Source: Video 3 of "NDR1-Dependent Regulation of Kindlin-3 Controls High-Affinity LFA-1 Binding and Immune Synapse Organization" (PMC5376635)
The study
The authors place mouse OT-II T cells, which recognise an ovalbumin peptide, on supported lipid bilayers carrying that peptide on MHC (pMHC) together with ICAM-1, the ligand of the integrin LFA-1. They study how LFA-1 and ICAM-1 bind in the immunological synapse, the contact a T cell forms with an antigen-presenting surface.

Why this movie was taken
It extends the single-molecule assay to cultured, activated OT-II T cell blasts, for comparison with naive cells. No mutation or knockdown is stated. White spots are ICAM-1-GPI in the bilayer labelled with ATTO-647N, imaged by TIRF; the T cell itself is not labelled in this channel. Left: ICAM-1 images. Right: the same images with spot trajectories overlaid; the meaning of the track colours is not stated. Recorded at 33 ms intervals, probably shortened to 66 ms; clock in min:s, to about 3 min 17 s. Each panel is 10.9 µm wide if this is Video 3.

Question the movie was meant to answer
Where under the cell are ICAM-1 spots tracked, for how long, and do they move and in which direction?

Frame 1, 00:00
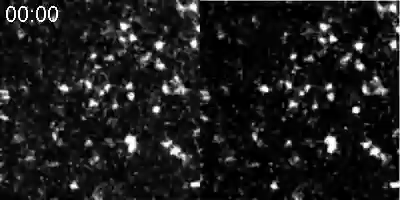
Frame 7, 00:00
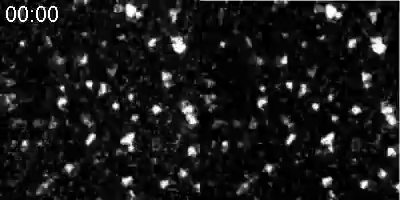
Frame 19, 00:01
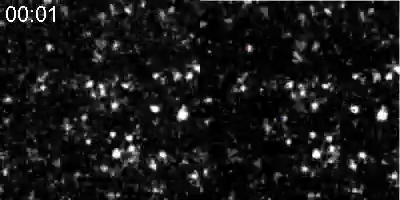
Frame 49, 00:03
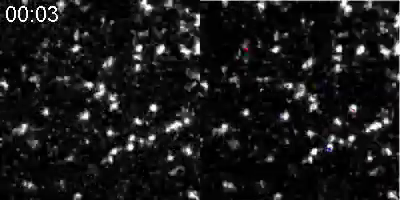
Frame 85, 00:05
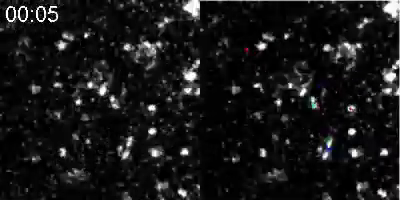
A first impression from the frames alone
One ICAM-1 is carried 1.2 µm inward, then parks for over a minute without changing brightness. Seen: the spot moves inward at just under 50 nm/s until about 25 s. Apart from one step near 33 s it then stays within a few tenths of a micron until it is lost abruptly at about 1:41. Its brightness is nearly constant and neighbouring captures do not move with it, so stage drift is excluded. Known: bound LFA-1 can be carried by centripetal actin flow, and in other T cells this flow slows toward the centre. Inference: a single LFA-1-ICAM-1 bond may outlive a change of mechanical state, from gripping moving actin to slipping or to a static anchor. If so, transport and bond lifetime are separable properties of the same bond.

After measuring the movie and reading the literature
Adhesion molecule rides inward, then stops and holds
In one activated T cell, one bright spot of the adhesion ligand ICAM-1 is carried about 1.3 µm inward in half a minute and then stays almost still for over a minute at nearly unchanged brightness; why it stops, and whether it is held by the same bond throughout, cannot be told.

A T cell grips ICAM-1 on the facing membrane with its integrin LFA-1, and in activated cells inward-flowing actin can drag the bound pair. The first reader saw one ICAM-1 carried inward and then parked. This is one event in one cell, and it is real. In the untracked panel the spot travels 1.3 µm in about 27 s at 40-50 nm/s, then stays within about 0.35 µm for over a minute until it vanishes near 101 s. Its brightness changes by 8%, though the display is clipped. A static spot excludes drift.

What could not be tested comes first. Actin was not imaged, and only every fifth frame was available. So neither the flow at the stall nor an unbroken bond is seen.

Two details count against a simple story. Smooth slowing fits almost as well as a sudden break. And the spot makes about six abrupt shifts of 175-240 nm, two of them around the stall at 26 and 32.5 s. A brief release and recapture by another LFA-1 remains possible.

Where it stops may explain why. The paper's Fig. 1E shows this cell with its cSMAC. The spot starts about 3.2 µm from the centre and parks at 1.8 µm. Other molecules also tend to move fast mainly far out: 12 of 22 tracks beyond 2 µm have a fast inward spell, against 9 of 34 within. This fits the published picture of inward flow differing between outer and inner zones. But the support is weak. Counted per track the trend is not significant (p = 0.16); the difference includes zero for 3 of 6 plausible centres; and only 2 of 6 tracks on both sides are slower inside. During the stall, neighbours on the same flank drift at a median 13 nm/s, the target at about 2. That leaves room for the reader's idea of a changed grip. I therefore lower slowing with position to 45%, hand-over to 25%, a private change of one bond to 18%.

No second such event was found here or in the naive-cell movie; the coarse kindlin-3 blast movie is no fair test. The source paper draws the trail and says that some blast trajectories move centripetally. Figs. 1-4, 7 and S1 contain no time course of a stalled molecule. What is left as new is that time course: a neat single case, not a rule.

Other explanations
1. Hand-over: brief release and recapture by a slower or anchored LFA-1, or exchange for another labelled ICAM-1; about 25%. For: abrupt shifts of 175 and 236 nm at 26 and 32.5 s, astride the stall and not shared by the static spot; the tracker accepts 0.22 µm steps; free ICAM-1 has D 0.40 µm²/s, about 0.23 µm per 33 ms (inference). Against: similar shifts at 9.5, 16, 68 and 92 s change no regime; brightness is continuous. Not tested at 33 ms.
2. The reader's idea: one bond goes from gripping moving actin to slipping or a static anchor while flow continues; about 18%. For: the stall is nearly complete, while same-flank neighbours drift at a median 13 nm/s and some windows reach 30-38 nm/s inward. Against: that sample is small and includes outward windows (to +67); no actin channel; continuity of the bond not shown.
3. The contact edge moves and then stops; about 8%. For: the trail starts near the right limit of the dark contact in the IRM image. Against: other held spots do not share the displacement. Only one IRM image, so untested.
4. Several molecules or bonds; about 4%. For: clipped display. Against: one-step loss, flux within 8%.
Drift or splice: excluded. Final loss is bleaching (half-life about 3 min) or unbinding; undecided.

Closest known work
Nearest: PMC5376635 (source, opened): same cell and trail, centripetal motion in blasts, anchoring in the inner pSMAC. Left as new: only the time course of one molecule (travel, slowing, over a minute of arrest, spot present throughout).
PMC5560663 (opened, passages): states that dSMAC and pSMAC actin flow at distinct rates, matched by TCR microclusters in Jurkat cells (citing earlier work). Same: position-dependent inward speed. Differs: TCR clusters.
PMC5778112 (opened, passages): integrin engagement slows actin flow in primary T cells through talin and vinculin. Differs: flow, not single bonds.
PMC2768823 (opened, passages): bead-labelled LFA-1 on T cells switches between two diffusion states. Same: change of mechanical state within a track. Differs: beads, no synapse, no directed transport.
PMC12993941 (opened, passages): TCR clusters move about 0.05 µm/s on mobile bilayers; immobile ICAM-1 stops flow. Same speed; not single ICAM-1.
PMC6156151 (opened, passages): review.
Not openable: PMC4332248 (LFA-1 and actin flow) and PMC3279382 (identity not verified). The Jurkat ICAM-1 study cited as ref. 45 was not read, so earlier reports of the same stall cannot be excluded.

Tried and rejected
Stage drift. A splice near 100 s, suspected because several held spots vanish at 98-102 s: losses are staggered and others persist. Whole-cell stop of flow at 28 s: another spot moves inward at 54 nm/s at 38-52 s. Slowing with radius as a firm explanation: not firm; p = 0.16 per track, bootstrap interval includes zero for 3 of 6 centres, and 2 of 6 tracks slower inside. Second travel-then-park event: none. sm6: first read the empty red channel, repeated on blue.

